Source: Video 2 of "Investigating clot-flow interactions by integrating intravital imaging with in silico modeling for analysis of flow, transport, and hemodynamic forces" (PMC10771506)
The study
The authors use a laser to perforate cremaster muscle arterioles in living mice, film the hemostatic clot by confocal intravital microscopy, outline it automatically in each frame, and compute blood flow, transport and forces around it. They compare a wild-type and a diYF mouse (altered αIIbβ3 integrin).

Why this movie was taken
It combines image and model data for the wild-type mouse. Panel a: CD41 channel (grey; platelets, the solid part of the clot) with the computed clot boundary in red. Panel b: clot area (axis labelled Volume, µm²) and aspect ratio against time; the full curves are drawn from the start and a red line and dot mark the current time. Panel c: computed surface-averaged flow-induced stress (µPa) against normalized volume (V/V0), points added over time; their colour is not explained. 300 images, 0.55 s apart, about 164 s. No scale bar. The flow is simulated in 2D, not imaged.

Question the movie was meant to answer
How do clot size, shape and computed flow-induced stress change together over time after injury in a wild-type mouse?

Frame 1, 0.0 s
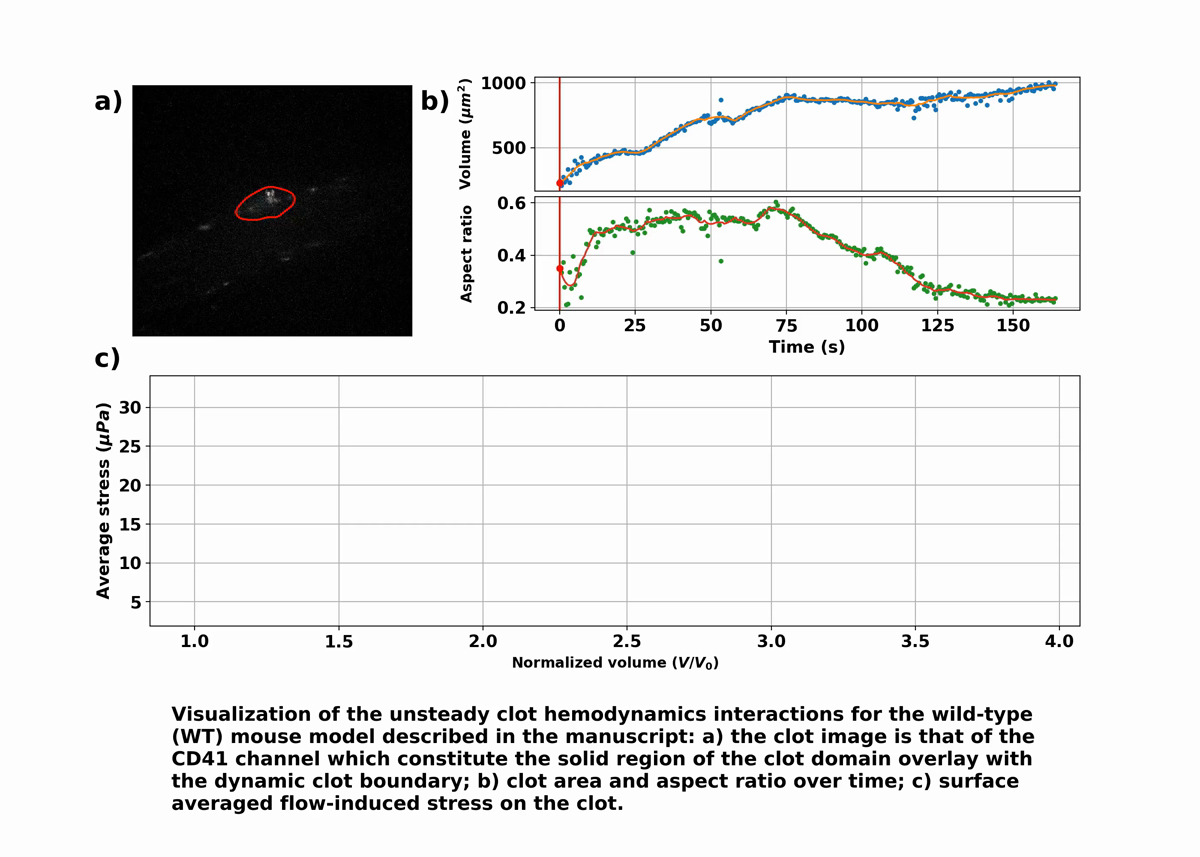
A wild-type mouse arteriole in the cremaster muscle has been punctured by a laser, and its platelets are beginning to plug the hole while blood keeps moving past. From other work, collagen exposed in the wall captures and activates platelets; thrombin, ADP and thromboxane recruit more, and activated αIIbβ3 binds fibrinogen to bridge neighbouring platelets. Outside-in signalling through the β3 tail then helps the mass spread and contract, the step altered in the diYF mouse used for comparison. CD41 is the αIIb subunit, so its signal marks platelets whether or not they are activated, and cannot by itself report activation.

The plug is still nascent: one small, bright platelet cluster occupies part of an outlined region of roughly 230 µm², and most of that region is dim, so platelets there are probably sparse or loosely packed. Its aspect ratio, about 0.35, describes a low, elongated deposit. Faint spots and short streaks elsewhere are probably single platelets, some carried along by flow during the scan.

The experiment asks how the growing plug alters the forces acting on it. A larger plug should protrude into faster flow, but the stress comes from a 2D simulation and no value is plotted yet.

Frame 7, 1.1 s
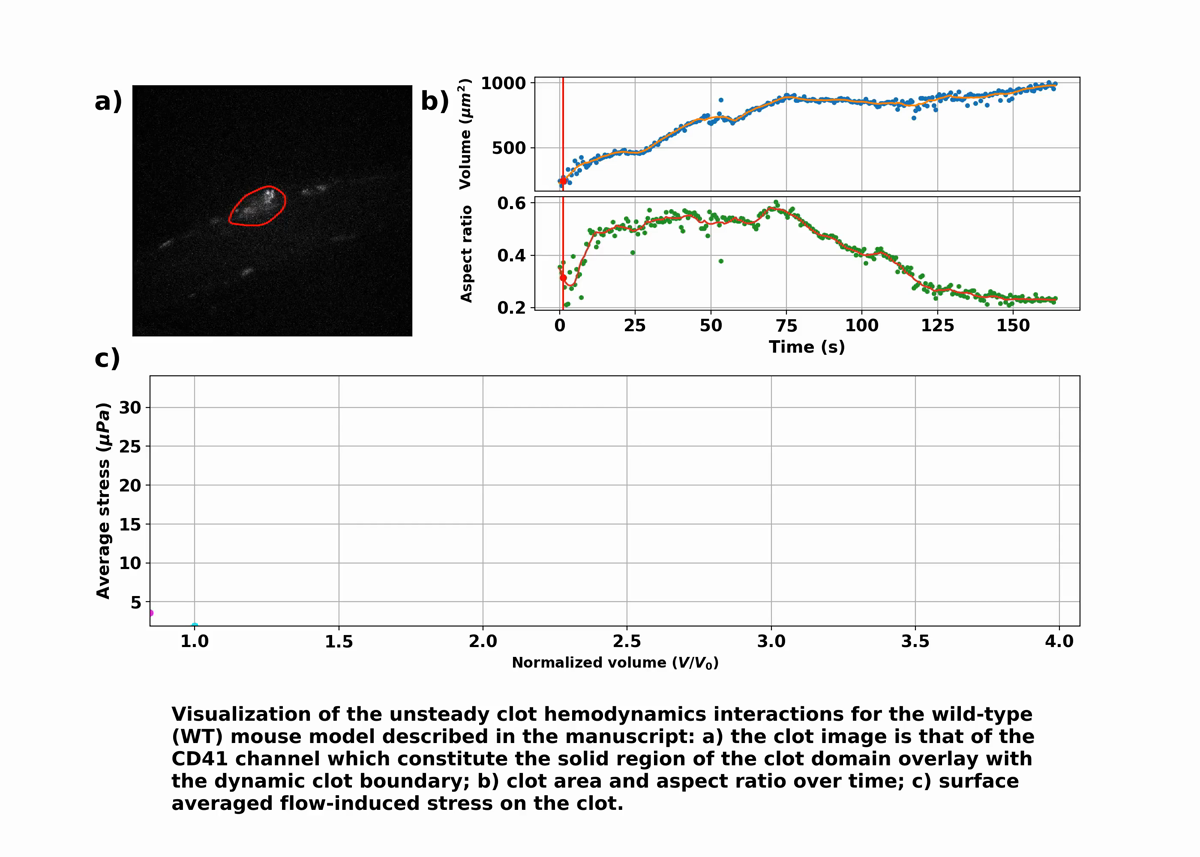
The platelet plug is holding its anchor and probably adding platelets on one flank. The brightest CD41 cluster stays in place while blood moves past, as expected of firmly adherent platelets. Beside it, the dim part of the mass gains patchy CD41 signal that persists over successive scans. New arrivals would explain this, although adherent platelets shifting into the focal plane could look the same. Outside the plug, platelets appear at different positions from scan to scan, so most are probably passing or only briefly tethered.

The boundary retreats on the opposite flank, but at this stage sparse platelets make the edge hard to define. Computed stress is about 2 µPa at V/V0 near 1 and 3.5 µPa near 0.85, while the smoothed area barely changes. That apparent shrinkage is therefore probably outline scatter, and two points cannot show how stress depends on size.

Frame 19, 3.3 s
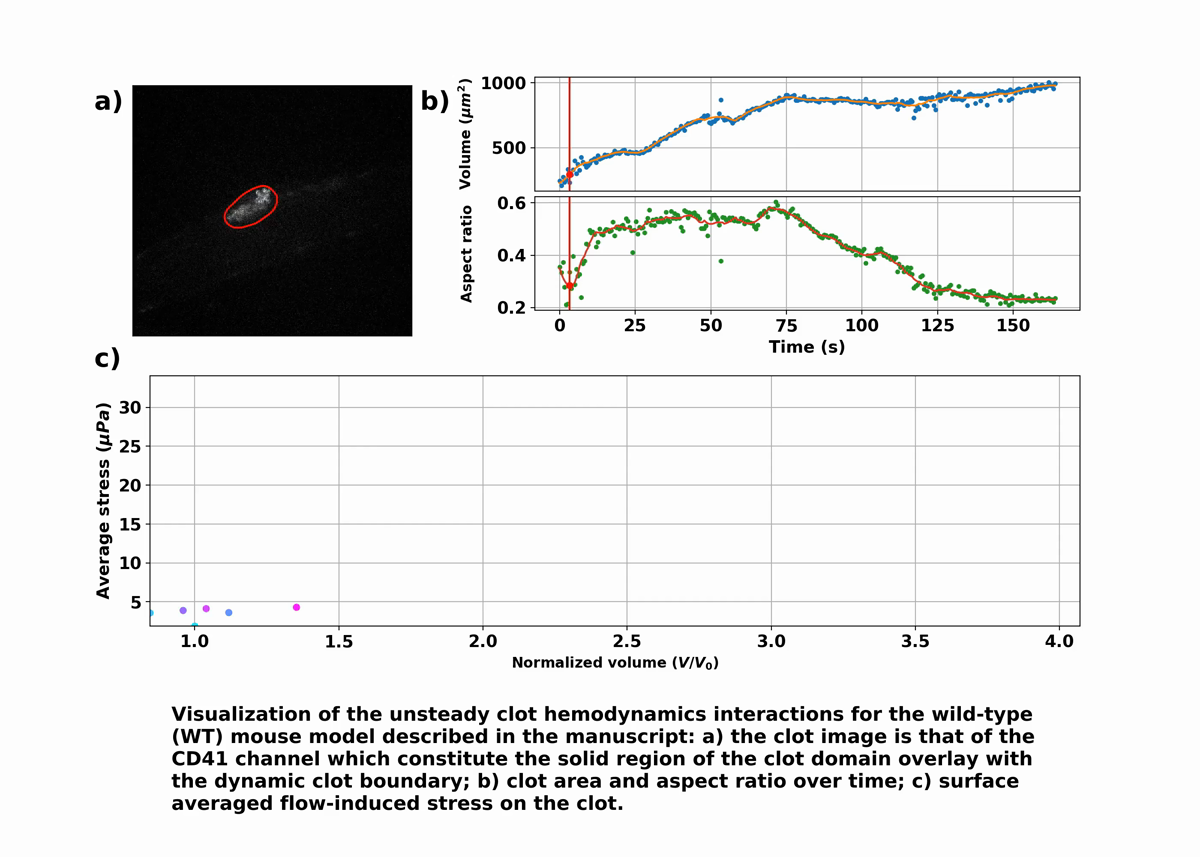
The plug is consolidating: CD41 signal now fills most of its length, where before there was one bright cluster beside a dim flank. The signal persists and brightens at the same site, which strengthens the earlier reading that platelets are accumulating there, probably by binding already adherent neighbours. Tighter packing or movement into focus could contribute. Outside the plug, the individual platelets seen earlier have been replaced by fainter streaks along the same two lines, as expected if most were passing or only briefly held.

Faint CD41 signal also extends from one end of the plug along the vessel. The outline takes this in as a thin tail near 2.2–2.6 s, then drops it. These are probably loosely tethered or passing platelets, so the smoothed fall in aspect ratio to about 0.28 likely reflects the tail more than real flattening.

Smoothed area rises modestly, to about 290 µm². Computed stress stays near 4 µPa. Its highest value, about 4.4 at V/V0 near 1.35, appears just after the tail was outlined and probably belongs to that shape, because the compact outline now drawn has not enlarged that much. A relation between size and stress remains unproven.

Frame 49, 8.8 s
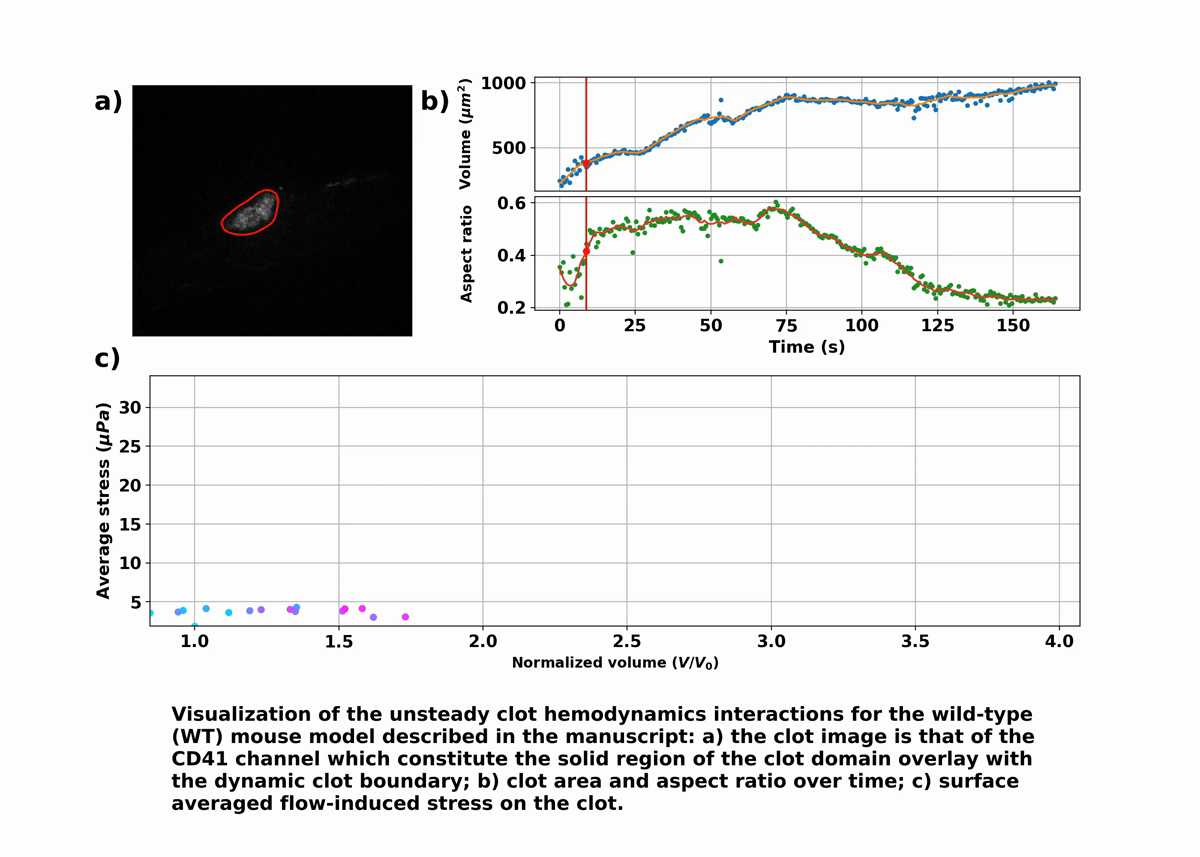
The wild-type plug is growing and thickening, probably because arriving platelets bind those already adherent. CD41 signal spreads mainly along the flank facing a second faint line of signal. If the two faint lines mark the vessel walls, the plug is now building out into the lumen. Smoothed area rises from about 290 to 380 µm², and aspect ratio rebounds from about 0.28 to 0.42.

Thin tails appear and vanish at both ends, once at the far end near 3.7 s and repeatedly at the end nearest the bright cluster, while the compact body persists. This supports the earlier reading that tails caused much of the dip in aspect ratio. Spots aligned beyond the ends are probably platelets moving or briefly tethered along the wall.

Between 8.4 and 8.8 s the signal from the surroundings and the lumen falls by half, the first bright cluster stops standing out, the near end of the outline jumps inward and a small CD41 spot appears beside it. Such a sudden, field-wide change is probably a focus or detection shift, so part of the final rounding and evening-out may not be biological.

Computed stress remains at 3–4.3 µPa up to V/V0 of about 1.7, so early growth has not clearly raised it. The lowest values, near 3 µPa at the largest sizes, coincide with tailed outlines, whose extra surface could dilute the average.

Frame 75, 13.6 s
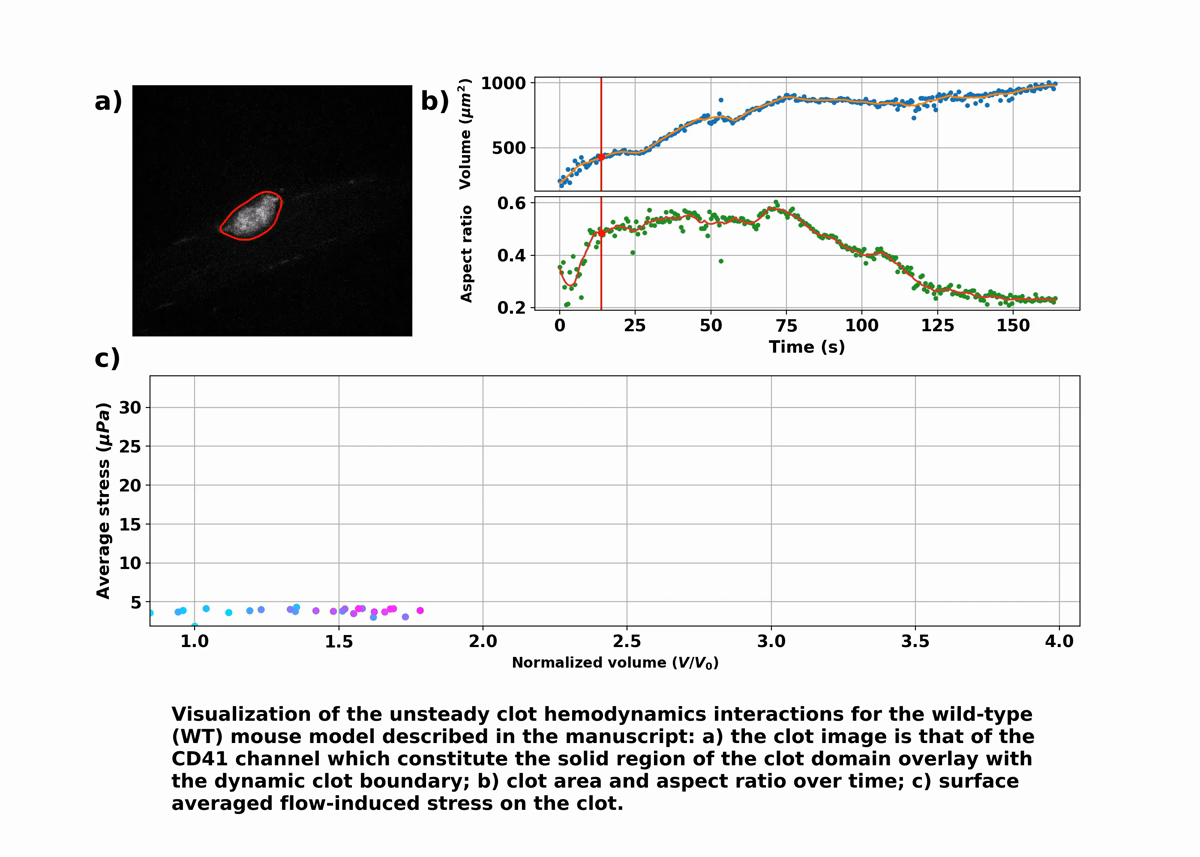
The wild-type plug keeps its platelets and adds more on the flank facing the lumen, but growth is slowing: smoothed area rises only from about 380 to 430 µm². Aspect ratio climbs to about 0.48 and levels off after roughly 11 s. The outline no longer takes in the tail, so part of that climb probably reflects its loss rather than thickening. CD41 signal fills the body more evenly and more brightly, suggesting closer packing, although the surroundings also brighten in the last scan.

Short CD41 streaks keep falling on the same two roughly parallel lines as in the first scans, one meeting both ends of the plug and one across from it, about 24 µm away. This strengthens the vessel-wall reading; the streaks are probably platelets moving or briefly held near the walls. The plug bulges toward the far line but leaves a wide gap, about 14 µm.

That open path may explain why computed stress stays near 3.5–4 µPa up to V/V0 of about 1.8. The newest point, with a compact outline, is about 3.9 µPa, which fits the idea that some tailed outlines lowered earlier averages.

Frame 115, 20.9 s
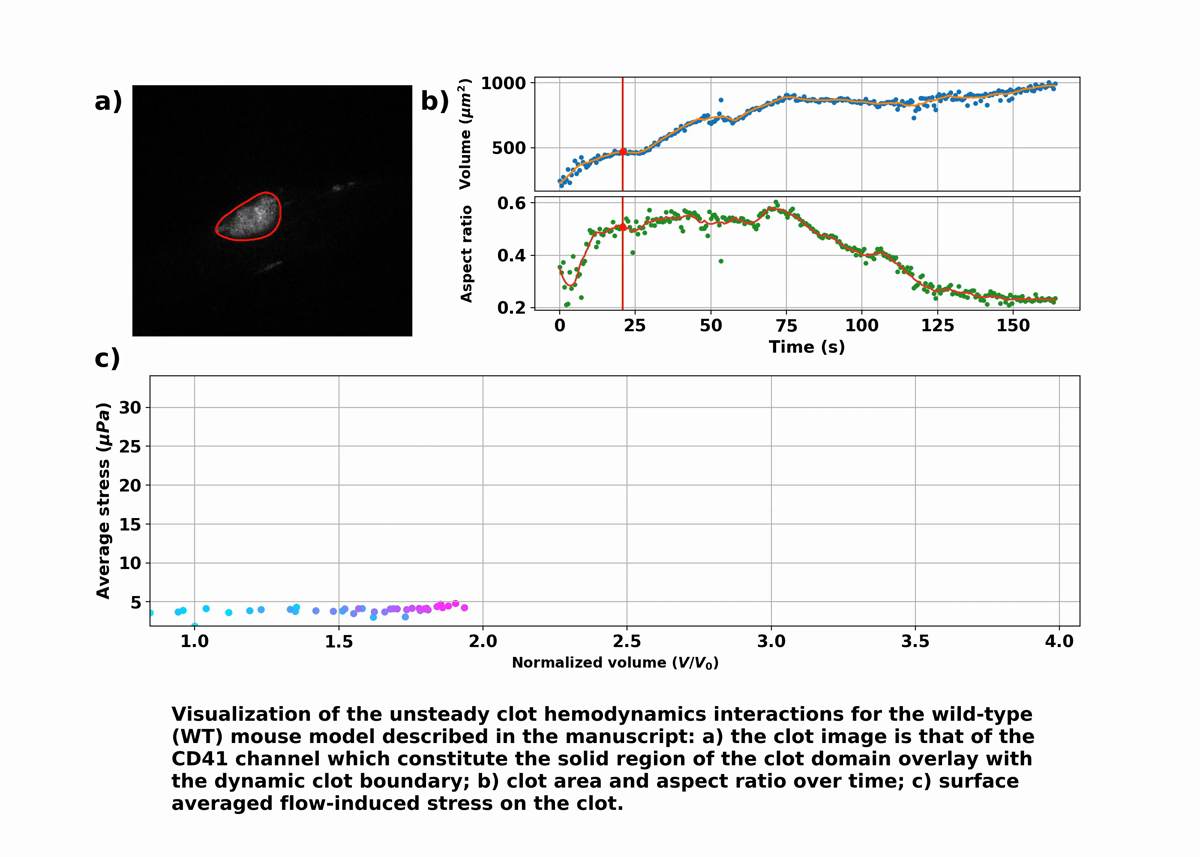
The wild-type plug is nearing a pause in growth: smoothed area creeps from about 430 to 465 µm² and flattens by the end, while aspect ratio holds near 0.5. Platelet capture may now be nearly balanced by shedding or tightening of the mass; CD41 alone cannot tell which. The body stays anchored and compact, and its small gain is mostly toward the tapered end, where sparse platelets leave the edge uncertain. CD41 signal is dimmer in the latest scan, but the surroundings darken too, so this is not evidence of platelet loss.

Along both presumed walls, a few CD41 spots now stay in nearly the same place for several seconds. These platelets are probably held there, rather than passing as most earlier ones seemed to be.

Computed stress edges up from about 4 to 4.8 µPa near V/V0 of 1.9. That is the first hint of a rise with size, as expected if the plug narrows the modelled flow path, but it remains small.

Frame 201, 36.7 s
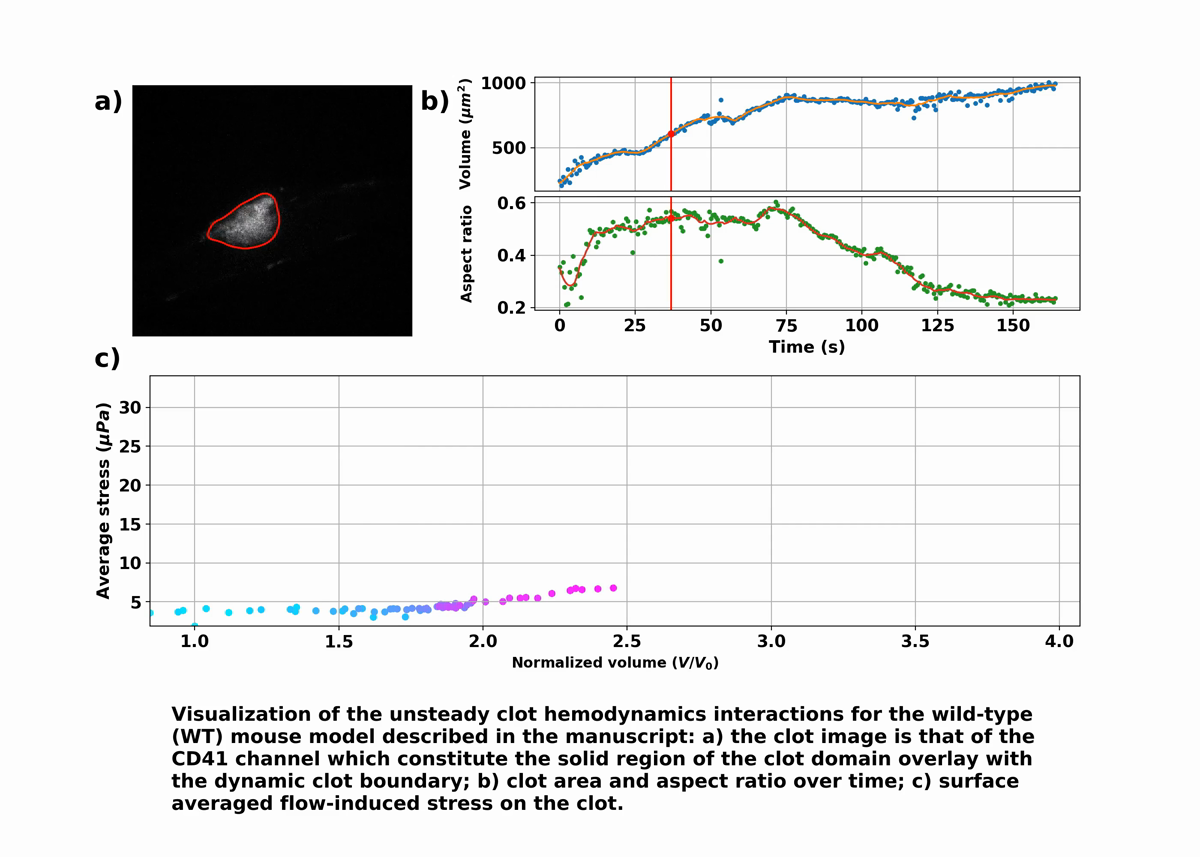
The wild-type plug pauses until about 27 s, then grows again: smoothed area climbs from about 465 to 600 µm², roughly as fast as in the first seconds. The earlier plateau was therefore temporary. Accumulating ADP or thrombin probably activates more platelets at the plug's surface, though neither is imaged, and platelets moving into the focal plane could contribute.

New CD41-positive area appears on the lumen-facing flank and at the tapered end, while the opposite end hardly moves, so the anchor holds and growth is lopsided. Growth both outward and along the wall may explain why aspect ratio rises only slightly, to about 0.54. The plug now appears to span more than half the distance to the far wall, marked by a few CD41 spots.

Computed stress now rises clearly, from about 4.5 to 6.7 µPa as V/V0 goes from about 1.9 to 2.45. This rise is proportionally steeper than the area gain, as expected if the plug narrows the modelled channel, and it strengthens the earlier hint.

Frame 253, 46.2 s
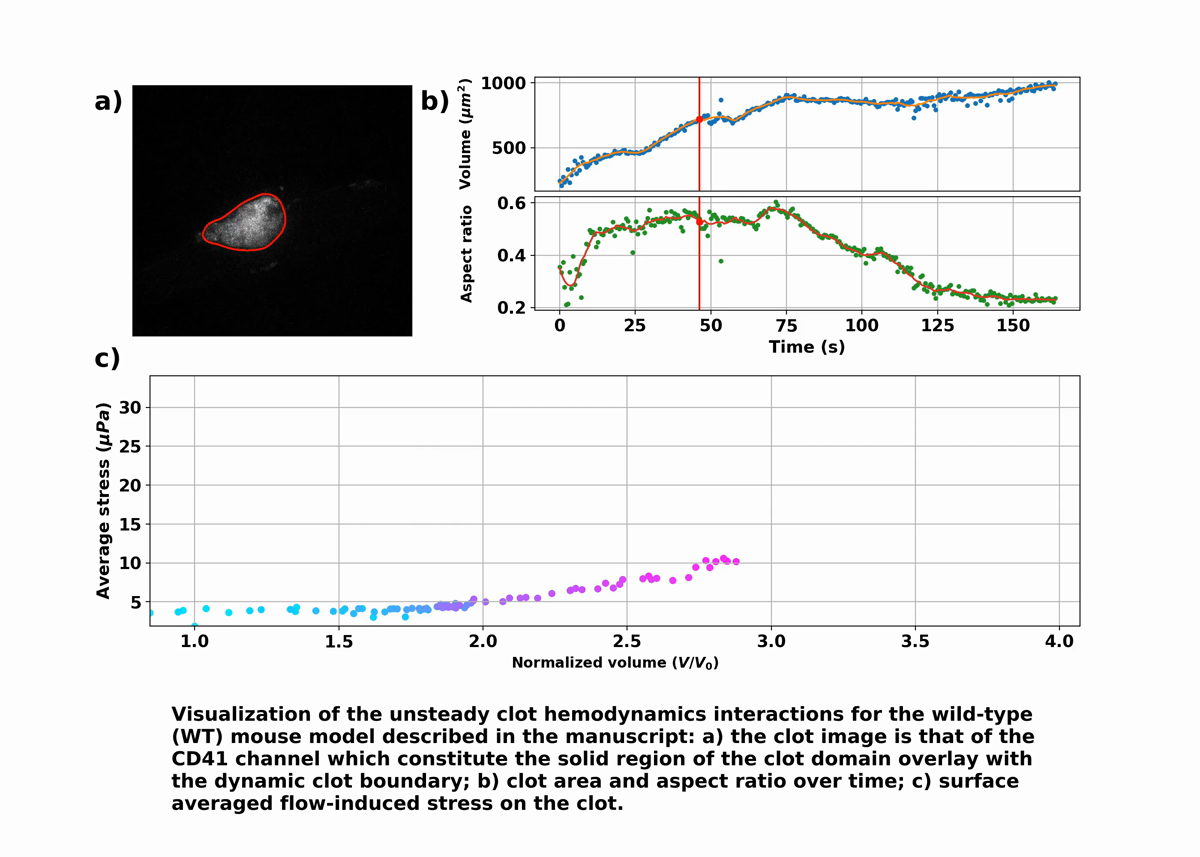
The wild-type plug keeps adding platelets, but now extends mostly along its wall rather than across the lumen. Smoothed area rises steadily from about 600 to 710 µm². The blunt end, almost still before, advances, most clearly after about 43 s, so growth is no longer confined to the lumen-facing flank and tapered end. The tapered end lengthens slightly and unsteadily, while the lumen-facing edge moves only a little. Aspect ratio peaks near 0.55 and slips to about 0.53, as expected from lengthening. CD41 signal brightens in the interior, which may reflect tighter packing, more platelets in focus, or both.

Computed stress rises by about half, from 6.7 to roughly 10 µPa, for an area gain of under a fifth. Much of this is a step near 43 s, followed by little change. In an already narrowed model channel, small further protrusion can speed flow disproportionately, though the changed outline may contribute. The anchored mass shows no visible loss of platelets as the modelled load rises.

